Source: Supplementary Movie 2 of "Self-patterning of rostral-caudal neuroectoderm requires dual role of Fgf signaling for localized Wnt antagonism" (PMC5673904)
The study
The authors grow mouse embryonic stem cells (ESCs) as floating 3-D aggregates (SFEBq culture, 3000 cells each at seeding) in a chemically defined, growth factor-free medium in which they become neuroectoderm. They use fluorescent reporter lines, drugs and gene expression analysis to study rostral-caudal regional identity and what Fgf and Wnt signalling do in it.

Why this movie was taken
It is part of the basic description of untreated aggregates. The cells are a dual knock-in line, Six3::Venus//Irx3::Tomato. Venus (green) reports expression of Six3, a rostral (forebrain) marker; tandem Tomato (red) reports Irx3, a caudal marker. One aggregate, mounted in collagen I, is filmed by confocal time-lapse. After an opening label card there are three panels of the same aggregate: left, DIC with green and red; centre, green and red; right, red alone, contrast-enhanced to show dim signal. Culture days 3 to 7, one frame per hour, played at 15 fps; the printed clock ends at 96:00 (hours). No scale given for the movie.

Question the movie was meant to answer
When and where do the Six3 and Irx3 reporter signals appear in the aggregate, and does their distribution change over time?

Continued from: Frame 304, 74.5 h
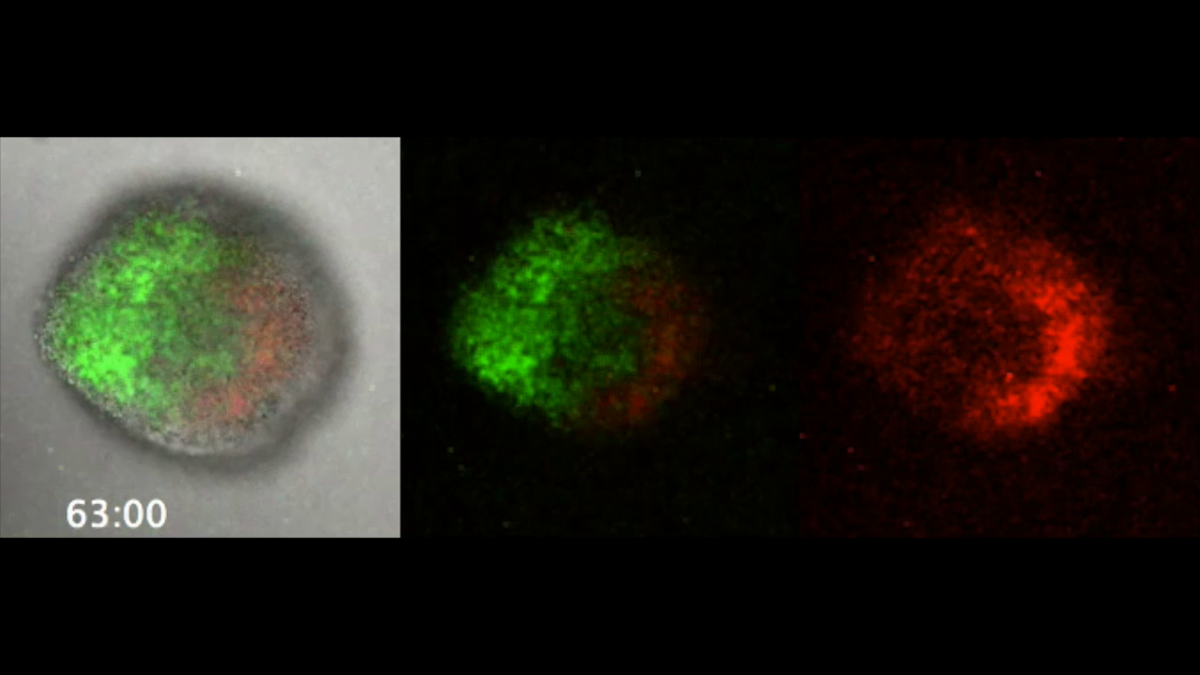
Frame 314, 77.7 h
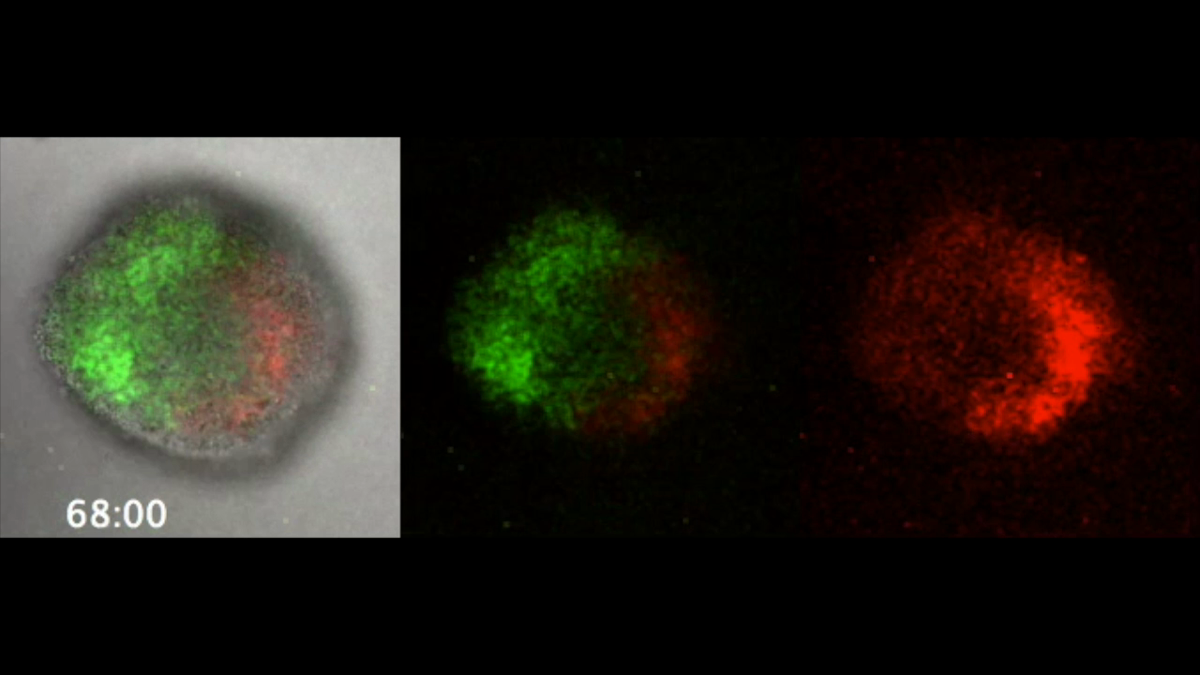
The two territories now seem to change in opposite directions, from 63:00 to 68:00 on day 5. Cells in the Irx3 crescent keep raising expression: Tomato brightens by about a fifth opposite the knob and the strong band thickens without invading the Six3 side.

Six3 reporter recovers briefly at 64:00 and then falls by about a quarter by 68:00. The loss is greatest over the centre and smallest in a compact cluster near the knob, so Venus becomes uneven, held best in that cluster and in a broader patch along the neighbouring rim. Venus is usually long-lived, so lower Six3 transcription or dilution by division would probably act more slowly. Transmitted light also shifts from 67:00, and in the last hour the faint Tomato on the Six3 side falls by much the same proportion as Venus, so at least part of the drop is probably optical; cells moving out of the focal plane may contribute.

The fading centre gains no Tomato, so these cells show no switch to caudal identity. Mutual repression could maintain the border but does not readily explain Venus loss far from it.

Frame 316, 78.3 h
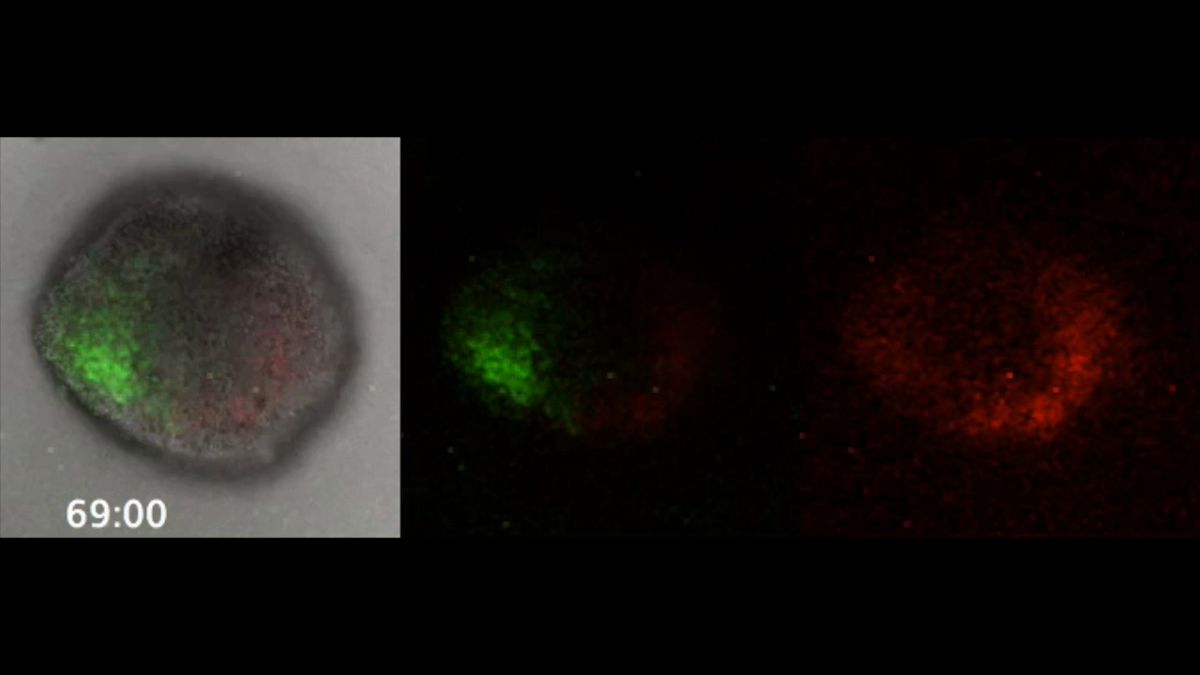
The aggregate's cells have probably not changed identity here: from 68:00 to 69:00, Venus falls by about 70% and Tomato by nearly 60% in a single hour, too fast for the loss of two stable proteins by repression, degradation or division. Massive cell death is also unlikely, because the outline and surface texture stay intact and in place. The loss is patchy: the compact Six3 cluster near the knob keeps about two thirds of its Venus while the neighbouring rim loses almost all of it, and where both reporters can be compared they fall by similar proportions at the same place. The brightfield image darkens in the same step. Light blocked unevenly in the optical path, or a small focus shift, therefore fits better than any change in the cells; a large tilt would have moved the outline.

The opposing territories survive this change, with the Six3 cluster near the knob and a dimmer Irx3 crescent opposite. Faint Tomato beside the Venus cluster could be low Irx3 or autofluorescence.

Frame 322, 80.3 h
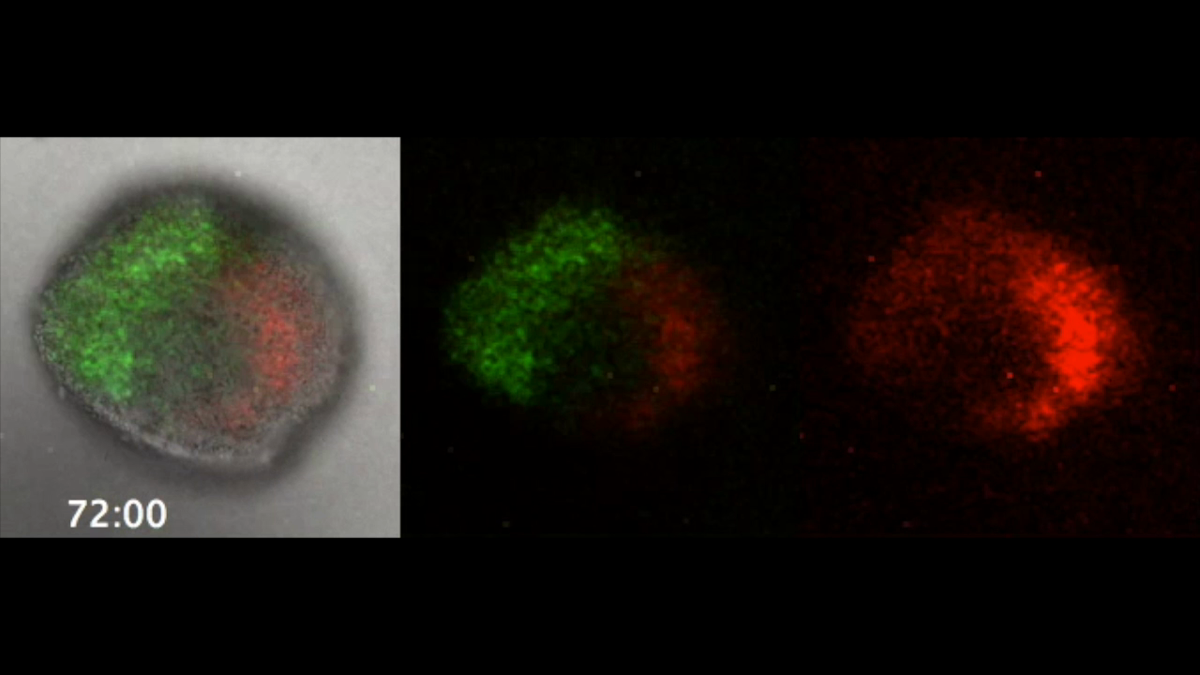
The aggregate still carries both regional identities: from 69:00 to 72:00 the Irx3 crescent and then the Six3 domain come back into view. Tomato recovers most of its brightness opposite the knob within one hour, while Venus first fades to two weak patches, brightens along the neighbouring rim at 71:00, and fills a continuous arc back to the knob by 72:00. Cells are unlikely to make or lose these proteins so fast. The reporters recover in different hours because they lie in different places, so a single lamp change fails; uneven light loss or a small focus shift that uncovers one side before the other is more likely, and the outline and surface texture show no large tilt.

By 72:00 Tomato is almost back to its level at 68:00, but Venus has reached only about two thirds of it, so whether the Six3 side has truly lost some reporter cannot yet be decided. The cells at the border keep Venus and Tomato mostly apart.

The faint Tomato on the Six3 side falls and returns with Venus, even while the crescent stays bright. Bleed-through could do this, but that Tomato did not rise when Venus doubled on day 4, so a shared loss of light on that side is the better explanation. The centre stays dim in both.

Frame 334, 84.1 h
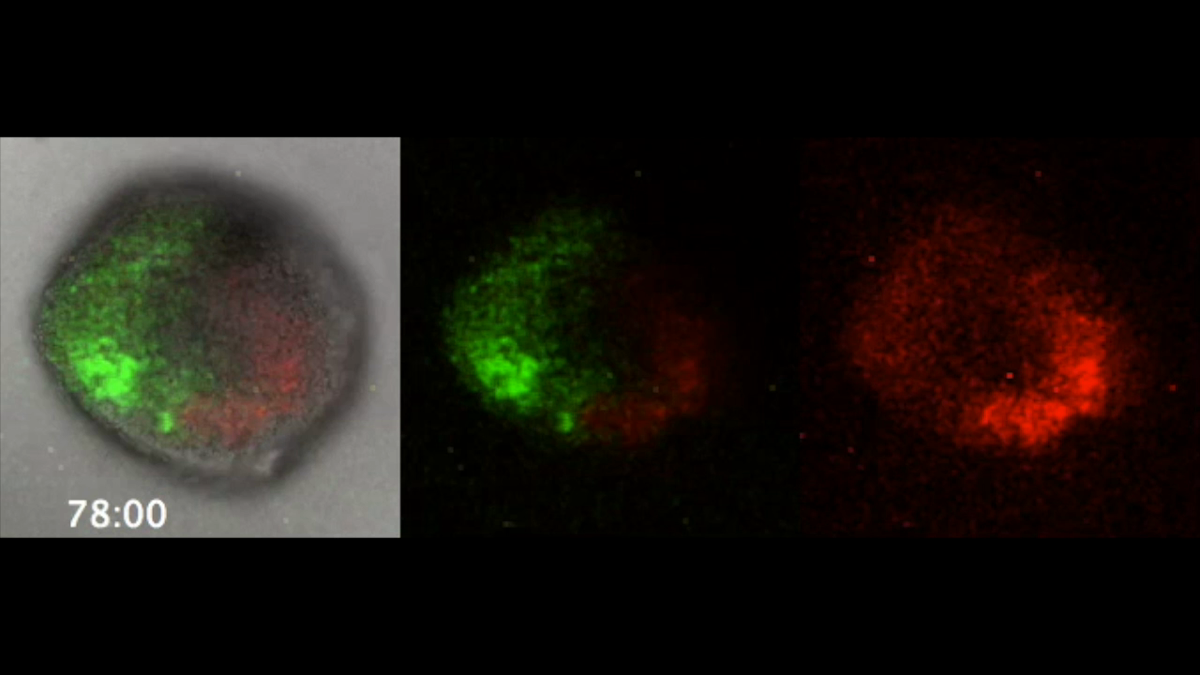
The aggregate keeps its opposing rostral and caudal territories through early day 6 (72:00 to 78:00), and the new view shows them meeting closely. One arm of the Irx3 crescent, seen best from 77:00, curves along the rim until its Tomato-positive cells lie next to Venus-positive cells, with little overlap. This fits cells holding exclusive identities, through mutual repression, sorting or both.

Both reporters dim at 75:00 to 76:00 and recover at 77:00, so cells have probably not changed expression. At 78:00 the compact Six3 cluster near the knob more than doubles in brightness while the crescent loses most of its far arm but keeps the near one. The brightfield shading shifts in the same hour, and the places that lose or gain fluorescence are largely those that darken or clear, so uneven light loss, perhaps with a small focus shift, is likelier than a sudden fate change. The outline stays in place, which argues against a large tilt.

The faint Tomato on the Six3 side is only slightly higher at that bright cluster, although Venus there is several times stronger than around it. That again fits bleed-through poorly; low Irx3 or autofluorescence is more plausible.

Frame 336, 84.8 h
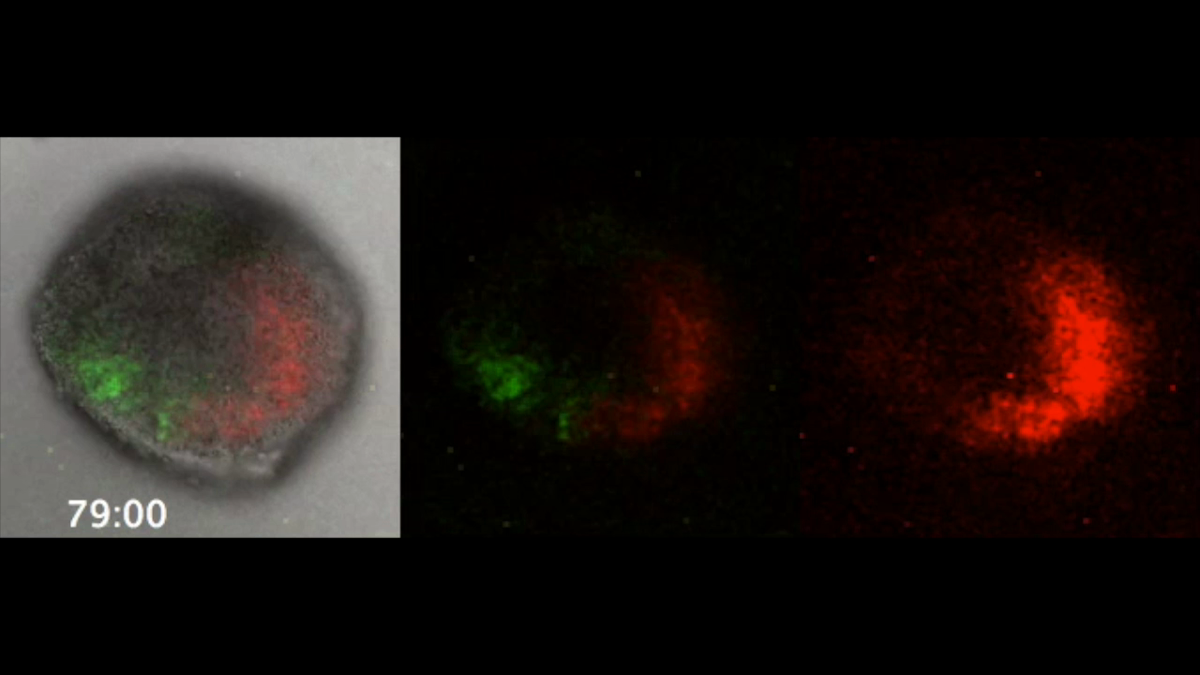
The aggregate's cells have probably kept their identities from 78:00 to 79:00 on day 6, even though the reporters swing in opposite directions. Venus falls by about three quarters and nearly vanishes from the broad Six3 domain, while Tomato strengthens by half along the middle of the Irx3 crescent and its far arm returns. An hour is too short for cells to clear stable Venus or to build that much mature Tomato, and opposite changes rule out a simple lamp change. The two reporters occupy different places, so light loss that shifts from one side of the aggregate to the other, or a small focus change, is likelier; the outline and surface texture stay in place, so a large tilt is not.

The compact Six3 cluster and a small Venus-positive group beside the near Irx3 arm dim but stay in place, so the aggregate has hardly rotated within the plane. The near arm keeps its brightness and its border with Venus shows little overlap, supporting stable, exclusive identities there. The Venus-poor rim gains no Tomato, so these cells show no switch from rostral to caudal.

Faint Tomato on the Six3 side falls with Venus, most simply because both lose light there, and this does not settle whether Irx3 is low in those cells.

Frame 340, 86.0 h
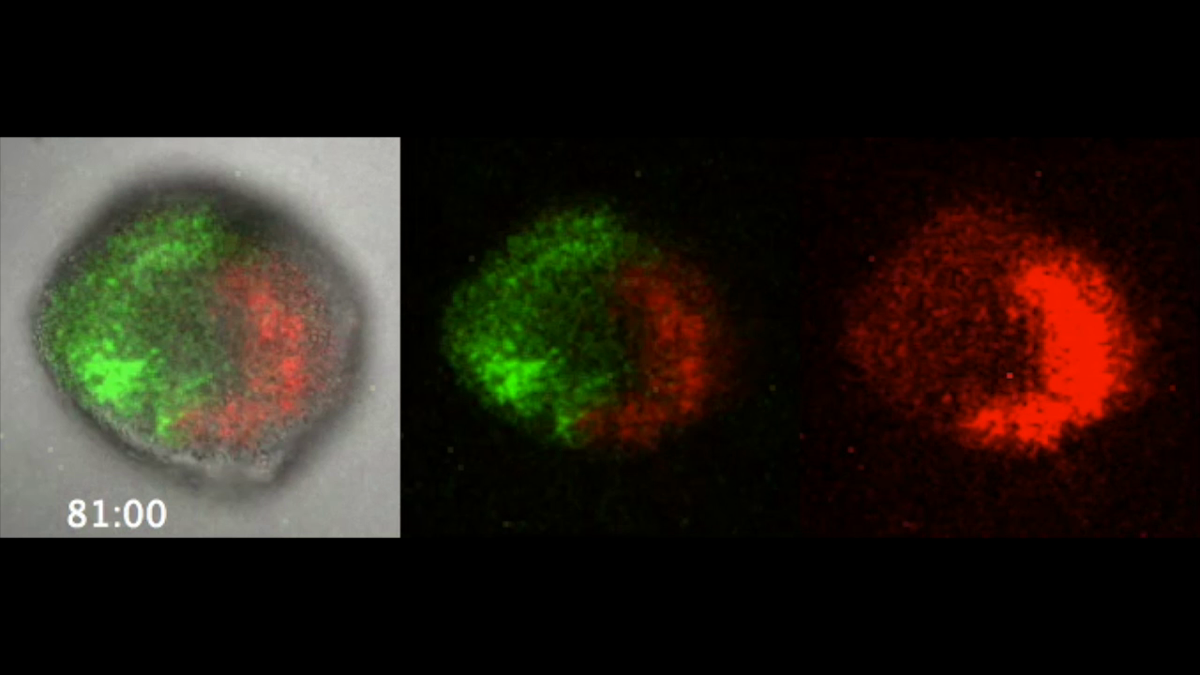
The aggregate's cells have retained the broad Six3 territory, which returns between 79:00 and 81:00 on day 6. Tomato strengthens first and the Irx3 band looks thicker at 80:00, while Venus recovers only weakly on the rim away from the knob and the compact cluster dims slightly. By 81:00 Venus fills the whole arc between them and reaches faintly into the centre. A threefold rise in one hour is too fast for new expression, and the brightfield background shifts with it, so the view has cleared rather than the cells changed. The same order, Tomato then Venus, occurred at 69:00 to 72:00, so the disturbance probably lifts from the caudal side first. The knob-side Venus now returns close to its level before 68:00, which supports an optical cause for most of the earlier loss there; the centre stays dimmer.

The Irx3 crescent is about a third brighter than at 72:00, probably a real build-up hidden by the swings, and the cells still meet along a fairly sharp border. A few mixed-signal spots beside the near arm could be co-expressing cells or cells stacked in depth.

Faint Tomato on the Six3 side rises with Venus but does not peak at its brightest cluster, so bleed-through alone fits poorly; low Irx3 or autofluorescence remains possible.

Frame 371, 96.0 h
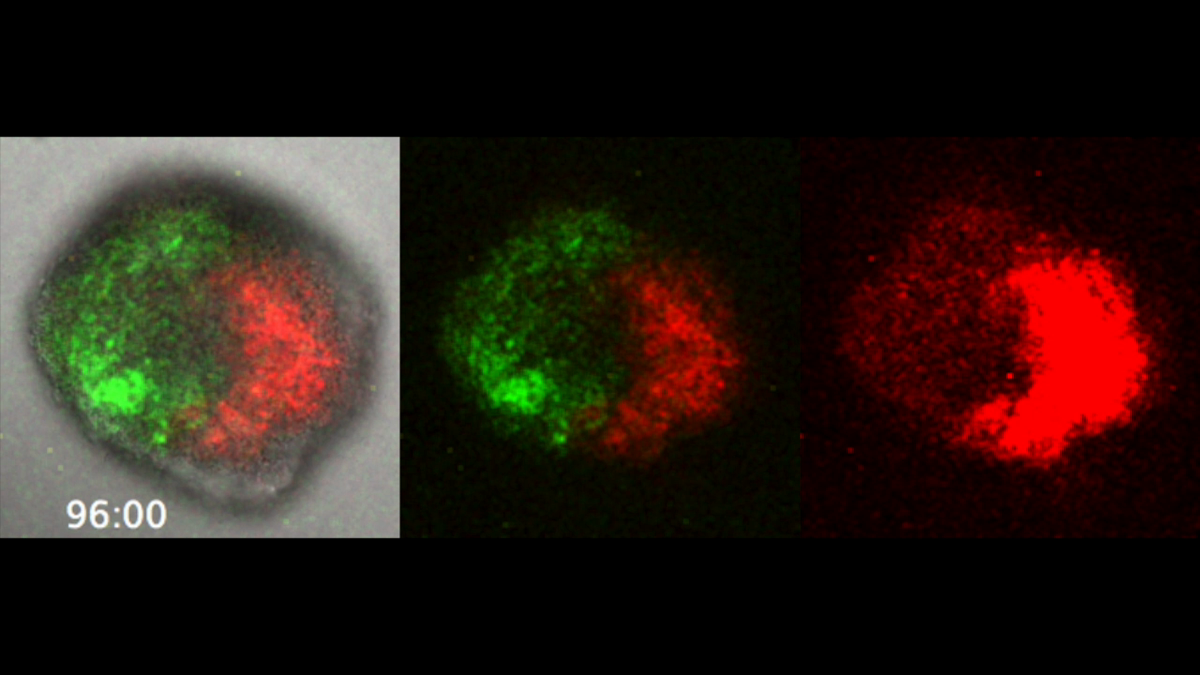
The aggregate ends the movie polarised, with its caudal side still strengthening from 81:00 to 96:00, through day 6 to day 7. Tomato, read without contrast enhancement, rises by about 60% in the region opposite the knob, and the Irx3 crescent thickens mainly toward the rim as the aggregate grows slightly on that side. This gradual change fits continued Irx3 expression and reporter build-up, probably with proliferation. The inner edge of the crescent moves only a little toward the centre, so the caudal cells scarcely advance into the Six3 side.

The view is not perfectly steady: Venus halves at 85:00 and dips again at 92:00, each time recovering within about two hours, and the first dip takes the faint Tomato on the Six3 side with it. These are again probably optical. Between them the compact Six3 cluster keeps its full brightness, while Venus thins by about a fifth over the arc and centre; lower expression, dilution or depth could explain that. Faint Tomato on the knob side does not rise, so wholesale conversion to caudal identity is unlikely. The border stays fairly sharp, apart from a small mixed-signal group beside the near arm.

Overall, Six3 appears first and broadly, then Irx3 rises where Venus is weak, and the two separate into opposing domains. No patterning factor was added, so self-made signals probably drive this, but one aggregate and two reporters cannot separate mutual repression from sorting or identify the signals.

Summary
Mouse ESCs becoming neuroectoderm without added growth factors form one aggregate with opposing rostral and caudal territories, while its diameter grows about 1.5-fold. At 00:00 (day 3) neither reporter is convincingly on. Venus then rises broadly and steadily from about 04:00 to 35:00, but from about 14:00 it accumulates mainly on one side and is clumped there by 25:00, so many cells probably enter a Six3 programme before diverging. Tomato becomes convincing between 25:00 and 44:00, first as a patch near the centre and then as a crescent facing the strongest Six3 domain. From 56:00 the crescent intensifies and its border with Venus clears; by 96:00 (day 7) it is thick and strong, while Venus persists as an arc with a bright cluster.

Between 68:00 and 81:00, and briefly at 85:00 and 92:00, the reporters swing within single hours, too fast for stable proteins. The outline and surface texture stay in place and both reporters change together at any given spot, so uneven light loss or small focus shifts are the likely cause. Mutual repression between Six3 and Irx3, proposed for the embryo, could sharpen the border, as could sorting. Self-made signals, perhaps Wnt and Fgf, probably bias the choice, but this movie shows none of them. In a sister movie of another aggregate, a Wnt-response reporter comes on from about day 4.5 on the side facing away from the rostral marker Rax, which fits a Wnt bias without proving it.

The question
The movie answers this clearly for order and broad distribution, and partly for exact onset and cell behaviour. At 00:00 there is no clear expression. Six3 reporter appears first, broadly across the cell mass, during day 3. Irx3 reporter is distinct as a patch by about 28:00 and as a crescent by 44:00, still overlapping weak Venus. At 72:00 and 96:00 the two occupy largely separate, opposite sides. The centres of the two signals lie about a tenth of the aggregate's diameter apart at 25:00, a quarter at 44:00 and a third from 63:00 on, so the distribution does change, from broad Six3 to polarised domains. Irx3 onset is uncertain because early Tomato haze could be autofluorescence. Reporter lag, the unsteady view on days 5 and 6, a dim centre and a single aggregate prevent tracing whether cells switched identity or moved.

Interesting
First, Venus is strongest at 44:00 on the side where a knob of loose cells projected at 00:00, and Tomato rises opposite. An early physical asymmetry might bias the axis. Confidence is low: in two sister movies of Rax reporter aggregates, loose cells lie on the Rax side in one and roughly opposite it in the other. Compare knob and axis angles across many aggregates, or graft a clump onto one side.

Second, a bright Tomato patch starts near the centre, shifts toward the rim by 44:00 and later evens into the crescent before the whole crescent brightens. This could mean local signalling followed by wider induction, or cell movement. The patch is clear, its cause uncertain; sparse nuclear labelling with light-sheet tracking, plus a Wnt reporter, would separate these.

Third, a compact Venus cluster is as bright at 96:00 as at 81:00 while the surrounding arc thins by about a fifth. It could be a more strongly rostral subgroup, such as early eye field, or simply dense cells at a favourable depth. Confidence is low to moderate; clear and section day 7 aggregates and stain for Six3, Rax and Foxg1.

